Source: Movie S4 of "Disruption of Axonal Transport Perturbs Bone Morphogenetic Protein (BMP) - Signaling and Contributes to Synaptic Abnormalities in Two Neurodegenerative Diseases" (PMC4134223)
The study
The authors use Drosophila larvae with altered motor proteins, or expressing human disease proteins, to study axonal transport, BMP signaling and the neuromuscular synapse.

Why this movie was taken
It is part of the live imaging of TKV, a BMP receptor, inside axons. A dissected third-instar female larva expresses TKV-GFP (bright signal, marks the receptor and vesicles carrying it) together with human APPswe, amyloid precursor protein with a familial Alzheimer's disease mutation, in neurons via APPL-GAL4. A companion movie shows TKV-GFP without APPswe. Single greyscale panel of larval segmental nerve axons, widefield, 100× objective. In the paper's figures cell bodies lie to the left and synapses to the right; this is not marked in the movie. The caption gives 2 s per frame, but the printed clock runs from 00:00 to 01:13 over 147 frames (about 0.5 s per frame), so the true interval is unsure. No scale bar; the methods give 0.126 µm per pixel, if the movie was not resized.

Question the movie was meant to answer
How does TKV-GFP signal in axons behave over time when APPswe is expressed?

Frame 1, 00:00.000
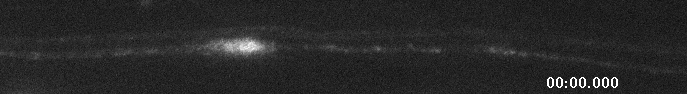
These are axons of a larval segmental nerve, a mixed nerve that carries motor axons out to body-wall muscle and sensory axons in (PMC12121464). APPL-GAL4 drives in neurons generally, so the movie does not identify the axon type; the BMP question concerns the motor axons. TKV is a type I BMP receptor. In work on the neuromuscular synapse, kinesin carries newly made receptor outward along microtubules, muscle releases the BMP ligand Gbb, and dynein returns activated receptor in endosomes toward the cell body, where the signal supports synaptic growth through phosphorylated Mad. TKV-GFP in an axon can therefore be outbound or returning, and brightness alone does not tell which, nor whether the receptor is signalling.

The neurons also make human APPswe. In fly larvae, excess APP is known to disturb axonal transport and cause organelle pile-ups (PMC3784514), so the test is whether TKV carriers keep moving or stall.

At the start, receptor is distributed very unevenly: one axon holds a large, spindle-shaped TKV-GFP accumulation, several micrometres long if the stated pixel size holds, while small, dim puncta string out along the axon on both sides and a fainter strand runs alongside. Such a mass is probably many carriers jammed in a swollen segment, though the membrane is unlabelled, so swelling itself is inferred. A single frame cannot show whether the mass is static or exchanging cargo, or which puncta are moving.

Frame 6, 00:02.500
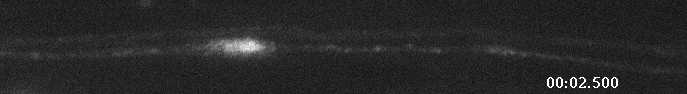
TKV carriers are already creeping in the fainter strand, while the bright receptor in the axon with the mass stays parked. One weak spot in the strand, level with the mass's bright end, slides about 0.6 µm toward the tapered end. A second, well beyond the tapered end, shifts about 0.4 µm the same way, if the stated pixel size holds. In the paper's orientation both head toward the cell bodies, as dynein-driven return traffic would, though no motor is labelled. About 0.2 µm/s on the printed clock is below the 0.33 to 0.39 µm/s averages of APP vesicles in cultured fly larval neurons (PMC4039462), and it would be four times lower if the interval was really 2 s.

In the axon with the mass, the accumulation keeps its length and bright core, and the bright puncta hold their spacing. The wait is too short to tell a pause from a lasting block there, and stalling cannot be pinned on APPswe without the companion movie. A constant accumulation could also hide balanced entry and exit.

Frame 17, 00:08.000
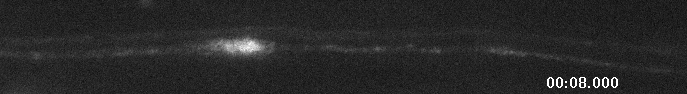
TKV carriers move in both the fainter strand and the axon with the mass, past receptor that stays parked. In the strand, the carrier beside the mass and the one beyond its tapered end each travel about 1.1 µm further toward the cell bodies, if the paper's orientation applies, at about 0.2 µm/s on the printed clock. A third, beyond the mass's bright end, drifts about 0.9 µm in the same direction.

In the axon with the mass, two dim spots among the puncta nearest the bright end advance about 1 µm away from it, while brighter neighbours keep their places. That group is therefore a mixture of held and mobile receptor, not a uniform pile-up. No carrier as bright as the held puncta crosses the dim stretch between the mass and this group, and the mass keeps its size and core. The held puncta may be tethered or jammed carriers, or stationary endosomes that normally reside in axons.

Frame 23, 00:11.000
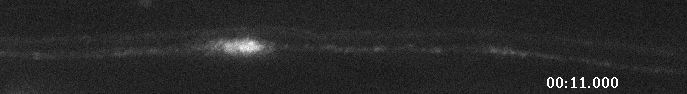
A weak TKV carrier now appears just outside the bright end of the mass, about 1.4 µm from its edge, and starts edging away from it. It may have left the mass, or have emerged from its glare after passing through. Among the nearest puncta, a dim spot travels about 0.9 µm the same way in 3 s on the printed clock, about 0.3 µm/s. In the paper's orientation, both head toward the synapse, as kinesin-driven outbound cargo would.

In the fainter strand, the carrier beside the mass continues the opposite way by about 0.6 µm. The one beyond the tapered end stops and begins to turn back, so pauses and reversals are part of the traffic here.

The bright puncta keep their order and spacing on both sides of the mass, including an isolated one well away from it, so holding is not confined to receptor touching the mass. Local tethering or a resident endosome pool could each explain this. The mass keeps its extent and bright core.

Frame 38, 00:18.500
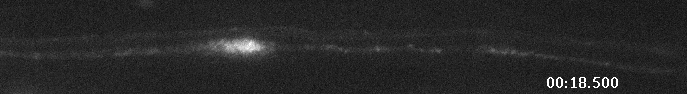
A TKV carrier crosses the dim stretch beside the accumulation. The weak spot that appeared at the mass's bright end runs about 3 µm away from it in 7.5 s on the printed clock, near 0.4 µm/s, passing a held punctum on the way. This speed matches the usual averages for vesicles in cultured fly larval neurons, so a motor is working in this axon, and a held punctum does not plug it. Among the nearest puncta, one dim spot advances about 1 µm further away while another turns back, as cargo with opposing motors might.

Beyond the next gap, a spot leaves the far cluster of puncta and starts along the dim axon, while a weak spot further along stays at about the same place.

In the fainter strand, the carrier beside the mass goes on about 1.6 µm in the cell-body direction of the paper's orientation. The bright puncta and the mass keep their form, so a held pool and a mobile pool coexist. Whether APPswe made the held pool remains open.

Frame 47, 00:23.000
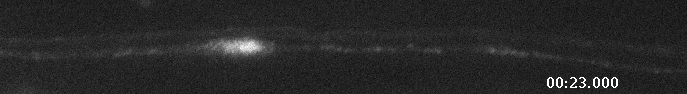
The TKV carrier that crossed the dim stretch reaches the first group of puncta and slows there, after another 1.3 µm or so. Reaching a group of held receptor may be where a run tends to end, through crowding or a change of motor, but one case does not show a cause. The spot that left the far cluster moves on about 0.6 µm along the dim axon.

The fainter strand now shows traffic both ways. The carrier beside the mass continues toward the tapered end, while others travel in the opposite direction: one approaching the mass from beyond the tapered end covers about 1.1 µm, and one beyond the bright end covers about 0.9 µm. Both senses of transport are therefore active close to the jam.

The dark gap within the string of puncta, beyond the accumulation, stays empty of any distinct spot, so no bright receptor traffic is seen passing between those groups. The bright puncta keep their positions, and the accumulation neither grows nor disperses.

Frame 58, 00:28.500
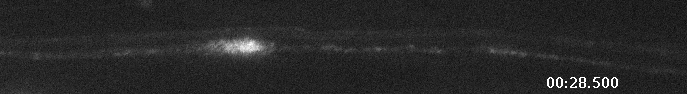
A TKV carrier runs along the dim axon far from the mass. The spot that left the far cluster covers about 2.3 µm in 5.5 s on the printed clock, about 0.4 µm/s overall and briefly faster, then stops in the dim stretch. Its direction is away from the mass, outbound in the paper's orientation. The faint, nearly continuous TKV-GFP around it could be receptor in the axon's plasma membrane or carriers too dim to resolve.

In the fainter strand, a carrier beside the mass moves about 1 µm toward its bright end while another beside it keeps creeping toward the tapered end. Two more, one on each side of the mass, advance about 1.3 µm in the outbound direction. These opposite movements cannot be drift of the preparation.

The bright puncta and the accumulation keep their places. The fainter strand has no comparable accumulation in view. If it expresses the same transgenes, large jams are focal rather than uniform, though lower expression or focus could contribute.

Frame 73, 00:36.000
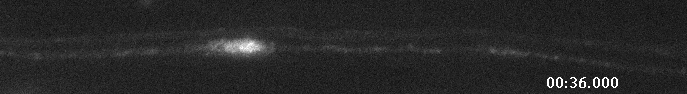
The TKV carrier that ran into the dim far axon has paused, staying in place for the 7.5 s of this interval and making one of the weak patches there look fixed. That patch is therefore a recently arrived carrier and not evidence of a resident cluster. A halt of this length after a run shows that parked receptor can come from mobile receptor.

Traffic continues elsewhere. In the fainter strand, two carriers move about 2.5 and 3.2 µm in the outbound direction of the paper's orientation, at 0.3 to 0.4 µm/s on the printed clock, while others drift just under 1 µm the opposite way. Among the puncta nearest the mass in the jammed axon, one dim spot moves about 1 µm away from it and another about 0.9 µm back toward it.

The brighter puncta keep their order and spacing, and the mass neither grows nor disperses, now for 36 s. Held and moving receptor share the axon, as would be expected if carriers alternate between runs and long pauses.

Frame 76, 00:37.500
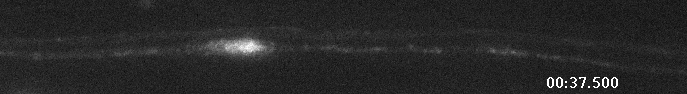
TKV carriers in the fainter strand keep moving through this short interval, while those in the axon with the mass wait. Two strand carriers, level with the mass and beyond its bright end, advance about 0.4 and 0.6 µm outbound in the paper's orientation, steps that count mainly because they continue longer runs.

In the dim far axon, the carrier that arrived earlier remains paused, and the brief rise and fall of its signal is no larger than the flicker expected from so few photons, so it does not indicate receptor arriving, leaving or fusing there. The bright puncta and the mass keep their places. A second and a half is too short to tell a pause from a lasting hold for any one of them.

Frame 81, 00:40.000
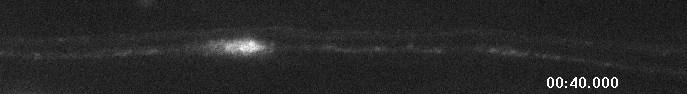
A dim TKV carrier leaves its place among the puncta nearest the mass and runs about 1 µm away from it in 2.5 s on the printed clock, about 0.4 µm/s. In the paper's orientation that is outbound, so a carrier in the jammed axon can change from paused to running. In the fainter strand, two carriers advance about 0.4 and 0.7 µm in the same direction, and the one that had been creeping the opposite way beside the mass has almost stopped.

In the far axon, the carrier that ran in earlier is still paused, and no spot advances from its patch to the other weak patch; their brightness changes only reverse from frame to frame. The dark gap within the string stays empty of any distinct spot. The bright puncta and the mass keep their form, so the movie shows which way some moving receptor travels but not whether the held receptor was outbound or returning, and the consequence for BMP signalling stays open.

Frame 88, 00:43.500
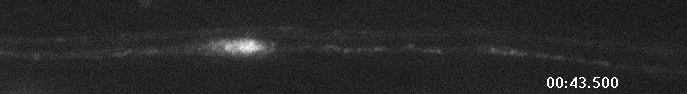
TKV traffic continues in both strands. In the axon with the mass, the dim carrier that set off among the nearest puncta covers about another 0.9 µm away from the mass. In the dim far axon, the paused carrier begins to shift the same way, so far by little more than the measuring error.

In the fainter strand, two carriers near the mass's bright end draw together from opposite directions at 0.15 to 0.25 µm/s on the printed clock, one outbound and one returning if the paper's orientation applies. A third, which had been running outbound, has stopped beyond the bright end, and the returning carrier beside the mass is also paused. Their independent starts and stops show that motors are still working, so a general energy failure or stretch damage in the dissected larva cannot by itself explain the held puncta. The bright puncta and the mass keep their places, held locally or resident there.

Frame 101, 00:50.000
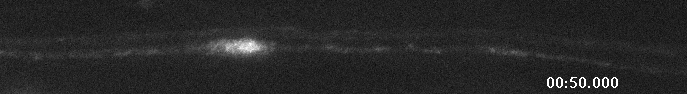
The carrier paused in the dim far axon resumes its run, leaving its patch and moving about 1.3 µm further from the mass. The weak signal that appears beyond the first patch is therefore moving receptor, with some fainter receptor left behind. Its pause lasted about 15 s on the printed clock, so standing still for many seconds does not mean permanent arrest. Nearer the mass, another dim carrier covers about 2.8 µm in the same direction at about 0.4 µm/s and reaches a bright held punctum. On the tapered side, a broad faint patch drifts about 1.6 µm toward the mass; it is too diffuse to count as one carrier.

In the fainter strand, a carrier beyond the mass's bright end starts back toward it, about 1 µm, and others advance about 1 µm the opposite way.

The accumulation keeps its lopsided form, with the densest TKV-GFP near one end and a dimmer taper toward the other. Carriers piling up mainly from one side could build such a shape, but so could uneven swelling or a tilt out of focus. The jam was established before recording began.

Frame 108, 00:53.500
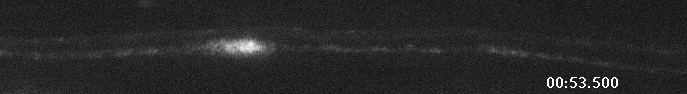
The TKV carrier in the dim far axon keeps running, about 0.9 µm in 3.5 s on the printed clock, and now stands clear of the faint spot left at its former stop. Nearer the mass, the outbound carrier slows as it passes the bright punctum it had reached.

In the fainter strand, carriers continue both ways: one level with the mass's bright end advances about 1 µm outbound in the paper's orientation, while one beside the mass and another beyond the bright end return by about 0.5 µm or more.

Several held structures are short streaks lying along the axon. Because these stay in place from frame to frame, they are not blur from moving carriers. They are probably receptor vesicles lined up too closely to resolve, or elongated endosomes. If they are rows of vesicles, small groups of carriers are held at several points with the large mass as the extreme case, and mobile carriers run among them. The mass keeps its length, core and taper.

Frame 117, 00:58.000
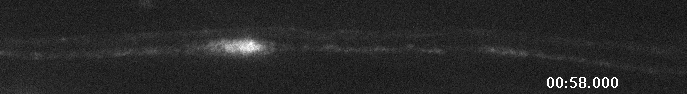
The carrier in the dim far axon continues away from the mass, about 0.9 µm in 4.5 s on the printed clock, while the faint spot it left stays put. One weak patch there is therefore receptor in transit and the other receptor held back. Nearer the mass, a second outbound carrier has passed the bright punctum and moves on by about 1.1 µm, so that held receptor does not block its neighbours.

In the fainter strand, one carrier runs about 1.5 µm outbound in the paper's orientation while another, beyond the mass's bright end, comes back about 1.3 µm. Each moves at about 0.3 µm/s. Beyond the tapered end, the small spot that has long stayed almost still begins to edge toward the level of the mass.

The bright puncta and streaks keep their spacing and the mass its form, so the receptor in the jammed axon is split between a stable held pool and a smaller visible moving one.

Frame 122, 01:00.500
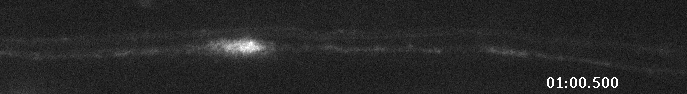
TKV carriers keep moving in the jammed axon beyond the bright end of the mass. The one in the dim far axon advances about 0.7 µm in 2.5 s on the printed clock, about 0.3 µm/s, and one nearer the mass about the same distance, both outbound in the paper's orientation. In the fainter strand, carriers advance outbound and return at 0.15 to 0.25 µm/s, so motors serve both directions there.

The bright puncta behave differently. After a minute they keep their places to within a fraction of a micrometre, so they are not creeping even at 0.05 µm/s, which would have carried them about 3 µm if the stated pixel size holds. Receptor is therefore either held firmly or running in bouts, rather than all slowed alike. The mass keeps its length, core and taper. Tethering, jamming or residence in stationary endosomes could each keep the bright pool in place.

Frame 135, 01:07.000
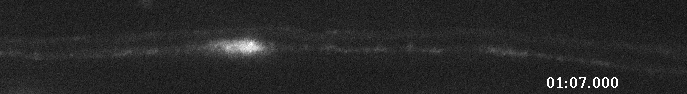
The small TKV carrier in the fainter strand beyond the mass's tapered end now runs clearly toward the level of the mass, about 1.5 µm at 0.2 to 0.25 µm/s on the printed clock. In the paper's orientation it heads toward the synapse, having crept or stood for most of the movie before this, so a carrier can restart after a very long near-standstill.

It is one of several moving. In the same strand, one carrier goes about 2.3 µm the same way beyond the mass's bright end and meets another coming back by about 0.9 µm. The carrier that had slid past the mass continues about 1 µm in the cell-body direction. Opposite movement in one strand points to both kinesin- and dynein-type transport, though motors are not labelled and the strand may hold more than one axon.

In the jammed axon, two dim carriers beyond the bright end advance about 0.9 and 1.4 µm away from the mass. The bright puncta keep their order, and the mass keeps its form.

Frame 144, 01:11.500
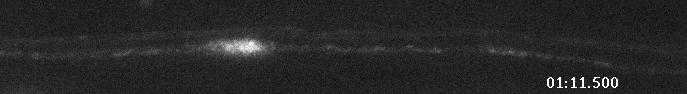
The TKV carrier beyond the tapered end keeps going more slowly, about half a micrometre further toward the level of the mass in 4.5 s on the printed clock. The step is small, but it carries on a run already under way. On the other side of the mass, a carrier in the same strand returns toward it by about 1.1 µm, at 0.25 µm/s, and the one that passed the mass goes on about 0.8 µm toward the cell bodies if the paper's orientation applies. The strand is therefore still an active two-way path.

In the jammed axon, the carrier that crossed much of the dim far stretch slows as it nears a held punctum there. Slowing close to held receptor could mean crowding or loss of motor grip, or be coincidence. The bright puncta and streaks keep their order and the mass its form, parked for about 71 s. Whether APPswe made this held pool still needs the companion larva.

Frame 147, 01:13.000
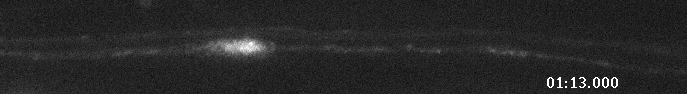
The movie ends with little change in this last 1.5 s. Two TKV carriers in the fainter strand, one beyond the mass's tapered end and one that passed the mass, shift by only 0.1 to 0.3 µm, in the directions they were already travelling, and the bright puncta, streaks and mass keep their places.

Across the movie, receptor in the jammed axon divides into a held pool and a mobile one. The mass and the bright clusters stay put for the full 73 s of the printed clock, with the mass neither gaining nor losing a visible share of its receptor. Dim carriers meanwhile run, pause and sometimes reverse beyond its bright end, mostly away from it, and carriers in the fainter strand travel both ways. Motors are therefore active, and the held receptor is arrested locally at many points or resident there, rather than trapped behind one complete plug. An APPswe effect on some carriers could produce this, but so could a normal endosome pool, and whether the held receptor signals is not shown.

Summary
Axons of the larval segmental nerve carry the BMP receptor TKV between cell bodies and synapses. In work on motor neurons, kinesin moves new receptor outward, and dynein returns activated receptor in endosomes to support synaptic growth. Here the neurons also make human APPswe.

From 00:00 one axon holds a large, spindle-shaped TKV-GFP mass, already formed when recording began, with smaller puncta and streaks on both sides. The mass keeps its length, bright core, taper and total signal, to within about 1 to 2%, through 01:13, and the brightest puncta keep their places. Dimmer carriers move past them. One appears at the bright end of the mass near 00:09 and crosses about 3 µm of the dim stretch by 00:18.5. Another leaves the far cluster near 00:15, runs until about 00:28, pauses for about 15 s, then runs on until about 01:07, some 9 µm in all. In the fainter strand, carriers travel in both directions throughout: one slides about 9 µm past the mass over the whole movie, and others pass the opposite way. On the printed clock, sustained runs are mostly 0.2 to 0.5 µm/s, broken by pauses and reversals.

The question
With APPswe expressed, TKV-GFP is split between a held pool and a mobile pool. The mass and bright clusters are stationary for 73 s on the printed clock, while dimmer carriers run slowly, pause and reverse in the same axon and in the strand beside it. The movie answers clearly that transport is not globally arrested and that the large mass does not visibly exchange much receptor. In the companion larva without APPswe (Movie S1), carriers also run, pause and reverse, with some spots parked for its full length, and its faster runs are about 0.5 µm/s on its printed clock. Pausing and parked spots alone are therefore not evidence of an APPswe effect. The clearest difference is the mass, whose brightest point is over ten times the typical signal along its axon, against less than twice in the companion. One larva of each cannot show that APPswe caused it. The captions and clocks disagree on the frame interval, so speeds cannot be compared closely. Direction in terms of cell body and synapse rests on the paper's orientation, and BMP signalling is not shown.

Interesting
1. The mass is lopsided, with its densest receptor near one end and a long taper toward the other, which faces the cell bodies if the paper's orientation applies. Carriers may have piled up mainly from one side, but uneven swelling or focus could look the same. I have low confidence in a directional cause. Bleaching the mass and following recovery from each side, with a membrane marker, would test exchange and swelling.

2. Carriers move among held clusters, mostly away from the mass on its bright side. On the tapered side only broad, faint signal drifts toward it. Held receptor is thus not a complete plug, but its nature is unsure: tethered carriers, small jams or resident endosomes. Imaging TKV-GFP with Rab5, Rab7 and microtubule markers would help, as would counting carriers entering and leaving the mass.

3. The fainter strand shows two-way traffic and no comparable mass. If it expresses both transgenes, large jams arise focally and perhaps depend on APPswe dose. That is uncertain, since expression or focus may differ, and the strand may contain more than one axon. Single-axon labelling with APP staining could relate dose to jam size and run length.

